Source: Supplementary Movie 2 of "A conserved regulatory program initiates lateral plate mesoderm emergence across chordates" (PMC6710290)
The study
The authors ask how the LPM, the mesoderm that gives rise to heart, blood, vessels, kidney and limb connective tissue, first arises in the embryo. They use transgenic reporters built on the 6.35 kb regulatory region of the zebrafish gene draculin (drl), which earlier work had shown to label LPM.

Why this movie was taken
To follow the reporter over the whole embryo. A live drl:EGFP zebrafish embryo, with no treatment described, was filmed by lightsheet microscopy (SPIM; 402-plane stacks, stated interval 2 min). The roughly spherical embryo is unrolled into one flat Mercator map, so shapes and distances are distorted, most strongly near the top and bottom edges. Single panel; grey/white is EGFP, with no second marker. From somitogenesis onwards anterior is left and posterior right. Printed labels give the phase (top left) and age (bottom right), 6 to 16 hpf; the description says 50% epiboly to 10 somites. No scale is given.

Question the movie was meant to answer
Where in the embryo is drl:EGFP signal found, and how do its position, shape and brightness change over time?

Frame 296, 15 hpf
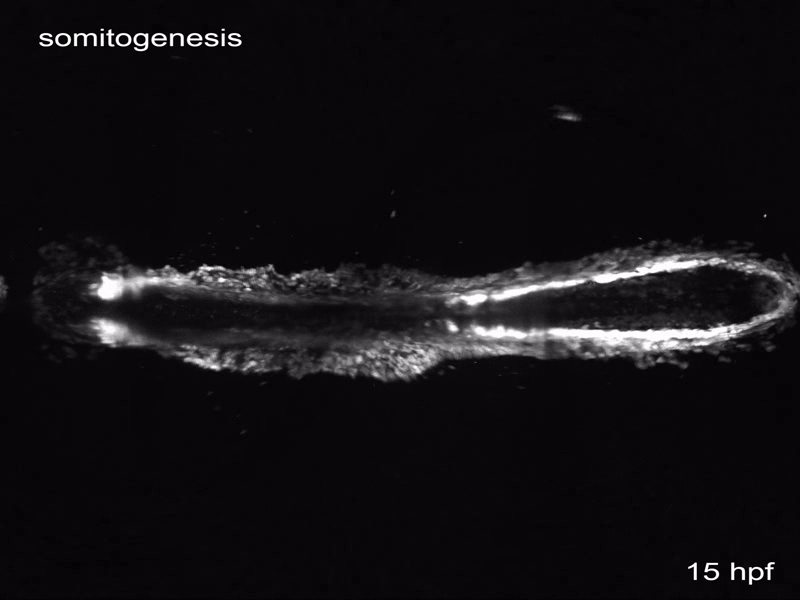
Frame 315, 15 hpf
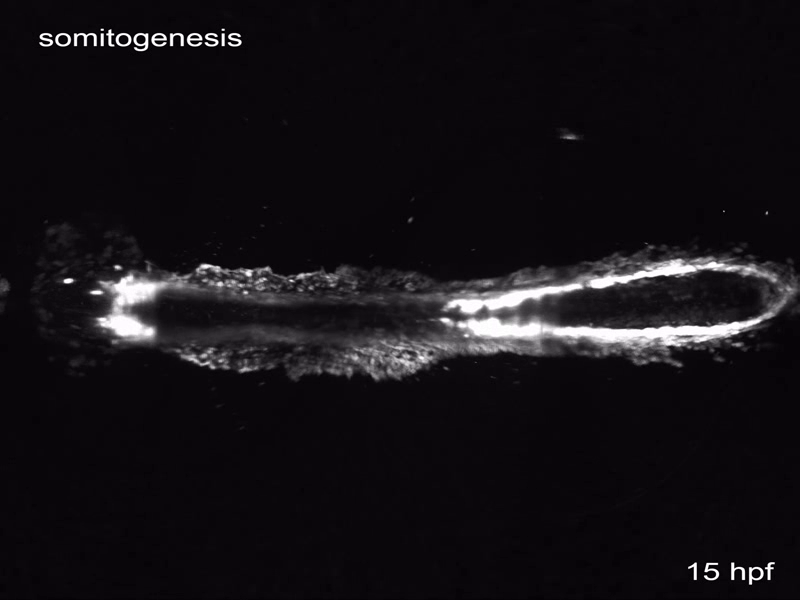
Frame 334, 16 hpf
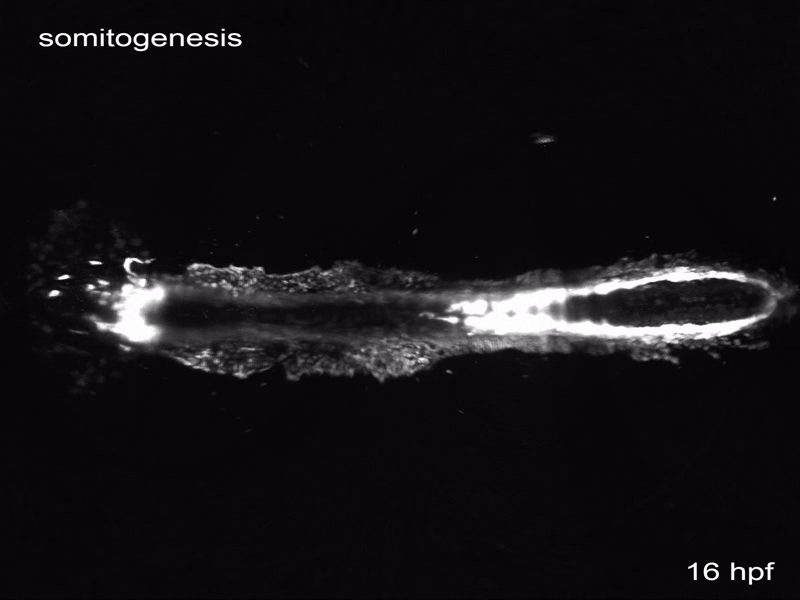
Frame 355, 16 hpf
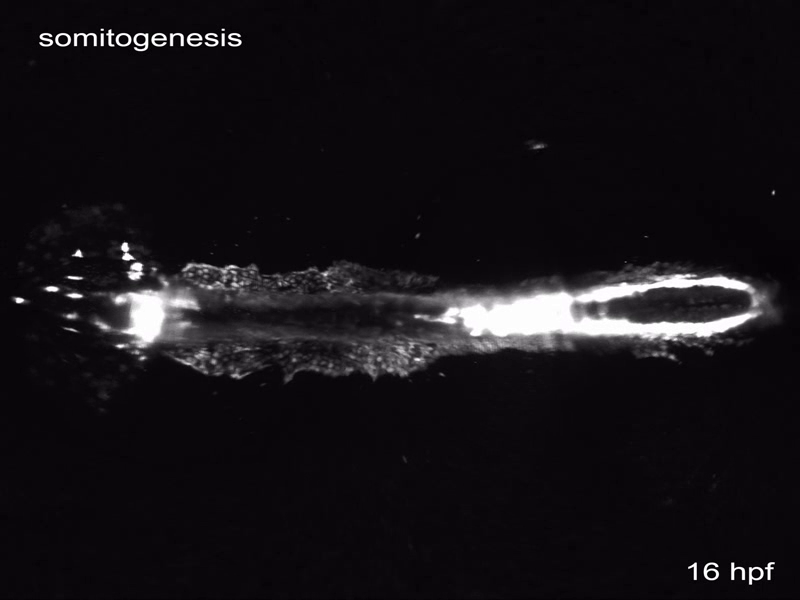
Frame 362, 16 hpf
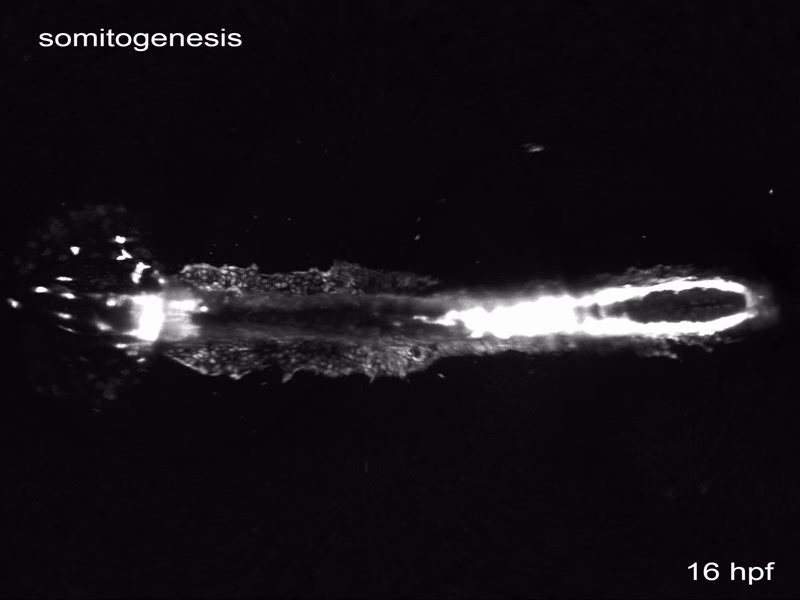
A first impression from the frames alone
The PLPM cords join through regularly spaced bridges laid down from front to back. Seen: the inner cord edges become scalloped, the scallops lengthen into bridges, gaps fill from the front, and new bridges appear behind the fused part while the loop behind stays open. Known: angioblasts move from the PLPM to the midline at about this age. Inference: the spacing, estimated in the notes as close to one somite, suggests that segmental structures gate the paths. Caveat: faint haze at several bridges continues beyond the cords onto the lateral side, so scatter or projection glare may contribute to the regular bars. Migration and an optical pattern imposed by somites both remain possible.

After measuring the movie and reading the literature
Blood-vessel precursor cords meet at evenly spaced points
In one zebrafish embryo filmed to about 16 hours, the two bright inner cords of likely blood and vessel precursors approach each other as evenly spaced facing bumps and join, broadly from front to back; whether the body segments set the spacing is untested.

The tests the somite claim needs could not be completed. Somite boundaries were not resolvable in Movie 1's nuclear channel, no cell was tracked, and no vessel marker is in these films. The role of somites is therefore untested.

What is seen, in one embryo: two bright inner cords of the posterior lateral plate mesoderm, the band where the source places lmo2/scl blood and endothelial progenitors (Fig. 1i,j,m), become scalloped on their facing edges, touch at the bumps, and the windows between then close. I list eight positions, seven of which fill by the last frame at 80 grey levels. The front five are about 21.5 px apart and the profile repeats at 21-22 px in four of four frames tested (p about 0.01, one null, frames not independent). The rear ones are closer, 17-20 px. At 80 grey levels the joins form front to back in six of six steps; at 150, five of six, while the first four windows close almost together. The whole space also narrows.

Light or tissue? Saturation rises to 28% of the region and straight faint bars cross the cords. The join profile matched outside strips above chance level in 4 of 28 comparisons, including empty background at frames 316 and 320, so glare contributes in Movie 2, and mirroring of the edges (front r 0.27-0.53, later rear up to 0.79) cannot rule it out. The better evidence is Movie 1, not a Mercator map: tapering wedges with dark clefts on both sides, three of three left peaks matched by a right peak within 6 px, though one of four right peaks is unmatched. The front pair of tips closes from 106 to 75 px. Movie 4 shows only weak bumps by eye; Movie 3 is not comparable. So one of three other movies repeats it clearly, without completed joins.

I infer labelled cell clusters at about 80%. A sheet dented by segments, or paths gated by somites, fit equally well; one-somite spacing rests on an assumed scale.

The source does not report this in what I read, but Fig. 3c-e (5 and 16 ss reporters) stayed unopened. The underlying process is known: angioblasts fill the midline front to back behind somite formation and need somite maturation (PMC8863375), at this age (PMC4468421). Left as new is only the measured spacing and left-right facing. Decisive next: an angioblast reporter with a somite-boundary marker, cell tracks, and embryos with disrupted boundaries.

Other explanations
(1) Optical bars from scatter, lensing at somite clefts or glare as the whole explanation: about 15%; as an added component in Movie 2: likely. For: straight bars, 4 of 28 haze comparisons above null including empty background at frames 316 and 320; mirroring cannot tell bars from cells. Against: triangular tips in Movie 2 and separated, tapering wedges in Movie 1. (2) A continuous cord moving medially and dented by somites or other segmental tissue, no separate streams: about 30%, compatible with labelled tissue making the bumps and not excluded. (3) Irregular clumping with no segment link: about 15%. For: extra peak in Movie 1, extra peaks and unequal spacing in Movie 2, somite registration missing. Against: one lag in 4 of 4 frames of the front region, paired levels in Movie 1. (4) Reporter switched on between the cords without movement: about 5%. Against: the gap narrows from both sides; but no tracks. (5) Mercator distortion or saturation alone: distortion does not make a period and Movie 1 is not Mercator; saturation does exaggerate final fusion.

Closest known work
Nearest: PMC8863375 (opened by keyword): Tg(kdrl:eGFP) angioblasts reach the midline in an anterior-to-posterior wave slightly behind somitogenesis; somite maturation opens a ventral midline cavity; convergence depends on somitic mesoderm. Same: stage, cells, front-to-back order, somite dependence. PMC4468421 (opened by keyword): Tg(fli1a:EGFP) angioblasts migrate 'between the somites towards the midline' and assemble under the notochord, filmed 12.5-16 hpf; the phrase could mean between left and right or between adjacent somites. Left as new: only a measured even spacing and left-right facing of the joins, in one embryo with support from one other movie; I found no such number in the passages read, and their figures and videos could not be viewed. PMC8044719 (abstract only): LPM cells migrate along the ventral surfaces of somites. From memory, untested: published angioblast films may already show clustered fronts.

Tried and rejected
Somite boundaries in Movie 1's red and blue channels: not resolvable, deep signal blurred and green edges bleed through; a failed test, not a negative. Somite shapes in dim Movie 2 signal: none clear. Left tip advance in Movie 1 as first stated (515 to 530): withdrawn, mostly a whole-field shift between frames 831 and 841; replaced by tip-to-tip distance. Claim that lateral haze correlates only late: withdrawn, background strip exceeded its null at frames 316 and 320. Second-wedge tips in Movie 1: contaminated by a faint arc. Rear mirror correlations before frame 326: negative, no scallops yet and edge finding unstable, reported but not used. First script failed on a missing library. Movie 3 not testable.

